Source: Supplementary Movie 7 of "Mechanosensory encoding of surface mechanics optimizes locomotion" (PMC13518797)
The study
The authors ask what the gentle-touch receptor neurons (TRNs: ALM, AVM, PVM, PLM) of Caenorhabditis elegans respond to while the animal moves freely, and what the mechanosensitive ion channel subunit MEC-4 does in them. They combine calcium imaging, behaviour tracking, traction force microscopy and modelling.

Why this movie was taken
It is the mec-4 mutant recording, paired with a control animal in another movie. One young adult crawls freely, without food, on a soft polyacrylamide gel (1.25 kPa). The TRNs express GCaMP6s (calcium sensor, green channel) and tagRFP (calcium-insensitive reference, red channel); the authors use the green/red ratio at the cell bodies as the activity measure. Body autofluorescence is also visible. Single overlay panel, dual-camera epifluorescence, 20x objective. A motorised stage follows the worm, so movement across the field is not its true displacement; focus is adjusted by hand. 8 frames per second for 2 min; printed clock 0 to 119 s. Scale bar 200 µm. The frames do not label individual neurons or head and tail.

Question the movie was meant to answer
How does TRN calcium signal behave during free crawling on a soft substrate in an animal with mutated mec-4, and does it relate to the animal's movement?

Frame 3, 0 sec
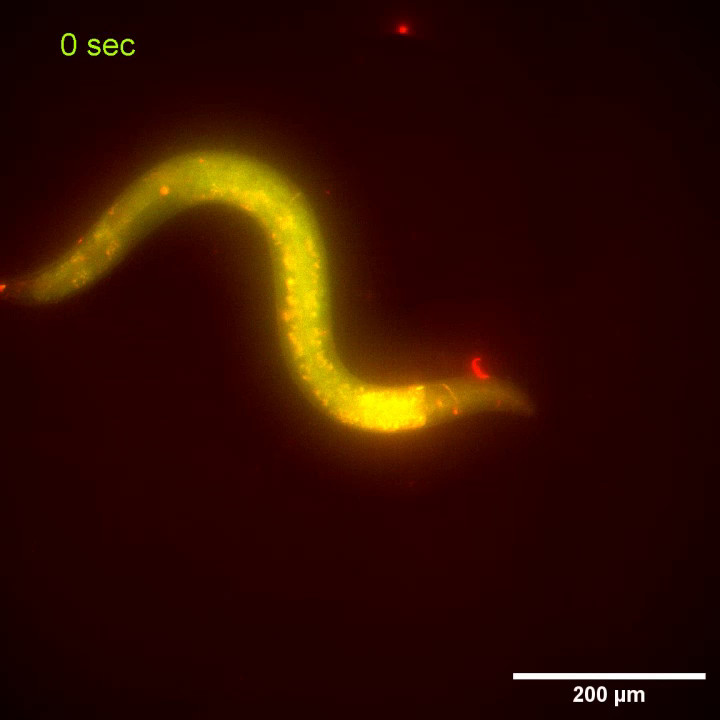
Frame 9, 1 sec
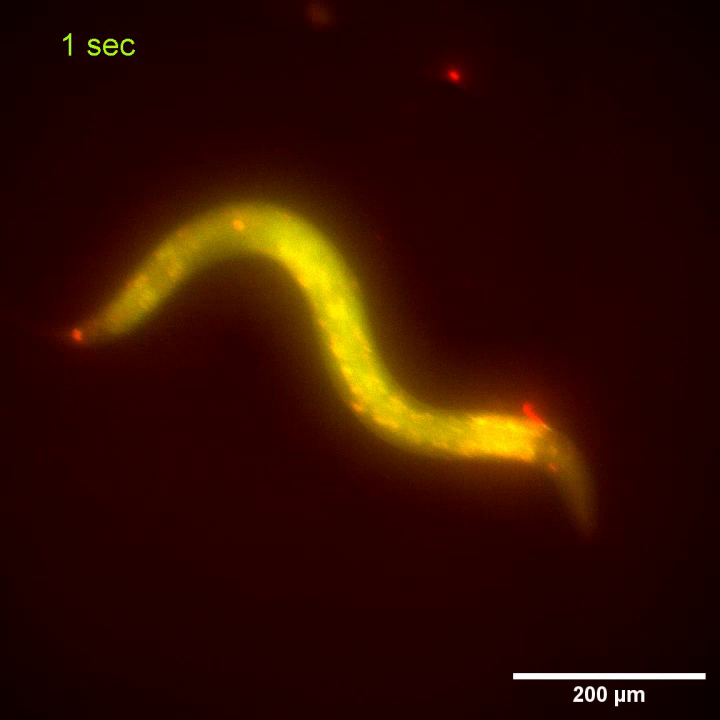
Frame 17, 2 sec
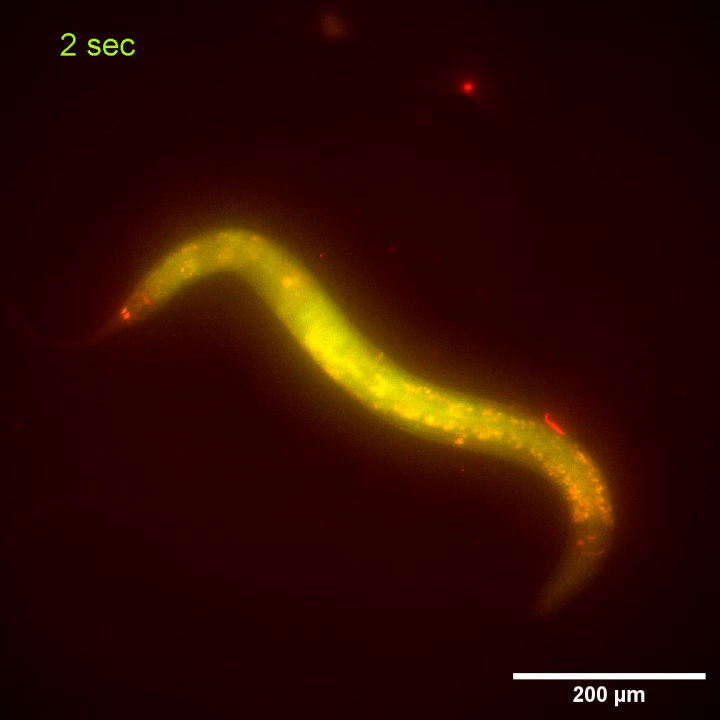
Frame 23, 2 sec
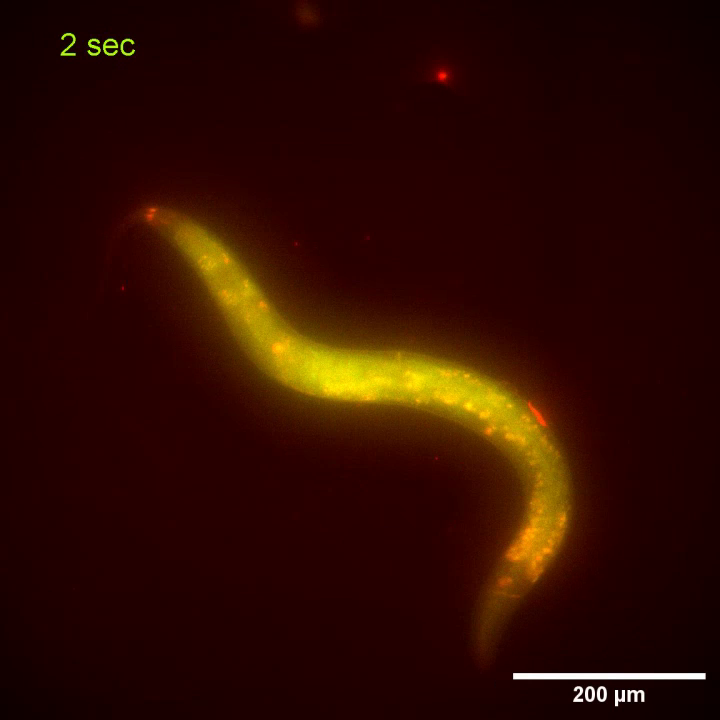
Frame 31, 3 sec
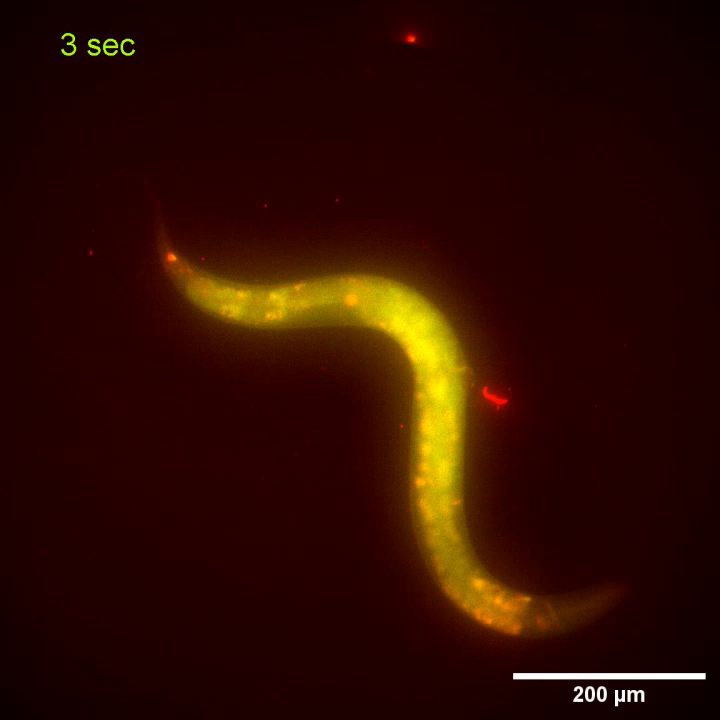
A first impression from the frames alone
The PVM candidate stays tagRFP-dominated through forward runs, reversals and tight turns. Seen: the spot remains strongly weighted toward tagRFP while the body bends both ways around it, during forward crawling (frames 3-57, 358-467, 658-959), backward crawling (112-166, 494-603) and at the tight loop apex (330). No contact-sheet frame shows a GCaMP6s flash. Earlier notes: a soma at the same relative position in the control looks much richer in GCaMP6s relative to tagRFP. Inference: MEC-4 may supply tonic or movement-driven calcium entry in this cell, because the difference looks like a low baseline as well as missing transients. Alternatives are lower GCaMP6s expression, bending too slow to open the channels, slow sensor kinetics, or a cell that is not PVM.

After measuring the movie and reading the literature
PVM-like cell stays calcium-quiet in mec-4 worm
In one worm lacking the touch channel MEC-4, a cell that is probably the PVM touch neuron showed no large calcium rise in 304 of 480 available frames, covering forward crawling, reversals and coils, while PVM in the one control worm rose and fell about fourfold; the paper already reports this kind of difference.

Limits first. There is one mec-4 and one control animal, the red channel is clipped, and the tests of cause (several animals, raw data, sensor calibration, rescue) could not be run. Fig. 5, the paper's own plot of this experiment, could not be opened; I read its legend and text.

What is seen: the first reader noted a soma-like spot in the rear of the mec-4 mutant that stays red with no green flash. I measured the slope of green on red at the spot, without saturated pixels. In 287 automatic frames it is 0.31, never above 0.49; 0.31 forward, 0.28 backward. In 17 of 17 hand-picked coil and tight-turn frames it is 0.22-0.40. That is 304 of 480 available frames. A 4 s doubling would be found in 97% of trials, a 1.25-fold rise in 21%, so the claim is no large transient, not no transient. In the control, PVM ranges from 0.37 to 1.50.

What speaks against a simple reading: unsaturated frames alone overlap, 0.29-0.57 against 0.43-0.78. The mutant was tracked on red and cleaned after the trace was seen; the control was tracked on green and not cleaned alike. The control PVM did not follow velocity (0.16) or curvature (0.05) in my measure, so this pair of movies does not show that its signal is movement-driven. PLM barely differs between the animals. The spot sits further back than the control PVM, about 0.32 against 0.39 of the tail-to-intestine distance.

What is inferred: that the cell is PVM, and that loss of MEC-4 removes its transients. Both strains carry the same sensor insertion, and the authors report larger, more frequent transients in wild type than in mec-4 across animals, citing this movie, with covariance absent in the mutant. Supp. Fig. 6 shows the same contrast for ALM and PLM. An earlier paper found that mec-4(u253) disrupts ALM calcium responses to gentle touch.

The second half of the interpretation, a tonic supply of calcium by MEC-4, is not established. When the control PVM is quiet its ratio falls to 0.37-0.5, near the mutant's. The observation is real, ordinary, and what the movie was published to show.

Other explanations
1) Not PVM (about 20%). For: on a tail-to-front-of-intestine scale it lies near 0.32, control PVM near 0.39, while ALM agrees (about 0.71 and 0.69; my estimate; the control intestine edge is poorly defined, quartiles 521-675). Against: no equally tagRFP-rich object at the control position by eye, though weaker red bands exist elsewhere; reporter is TRN-specific.
2) Quiet mutant and active control by chance (about 20%). For: n=1 each; Supp. Fig. 6 shows wide variation between animals. Against: group data in the paper.
3) Clipping, display scaling or unequal tracking (about 20% for explaining most of the level difference, about 5% for the absence of a twofold rise). For and against: as listed in the details.
4) Lower GCaMP6s per tagRFP (about 10%). Against: bicistronic, same insertion; PLM ratios similar. Not calibrated.
5) Weaker movement (about 5-10%). Against: the mutant crawls both ways, body waves mostly 140-250 px/s, in the control's range, and coils.
6) Slow sensor (below 5%): the control has the same one.
These overlap and need not sum to 100%.

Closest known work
Nearest: PMC13518797, the source (opened). Same neurons, strains and conclusion, in many animals. Left as new: nothing established; only an unshown question about the raw resting ratio.
PMC7010410 (opened): mec-4(u253) severely disrupts ALM calcium responses to gentle touch. Differs: imposed touch, ALM. It compares basal YFP/CFP for unc-7 (no difference); not for mec-4 in the passages read.
PMC4281349 (opened, a check, review): PLM of mec-4 nulls lacks mechanoreceptor potentials.
PMC12714349 (opened): PVM position in wild type and mig-15; no numbers taken.
PMC6692131 and PMC13187321, opened by keyword: nothing relevant returned.

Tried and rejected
Simple background-subtracted ratio (control PVM median 1.5), inflated by red clipping; replaced by unsaturated-pixel slopes. First wave-speed search hit its range limit; redone. Nearest-neighbour gap filling failed. A global tracker agreed with the straightened track in 46% of frames; its mutant numbers were discarded, and the control values quoted from a check come from the a check data. Values of about 0.5-0.66 at 5-7 s: read as tracker jumps. The mapping from strip to image picks one of two mirror positions by brightness, which can mislead checks.

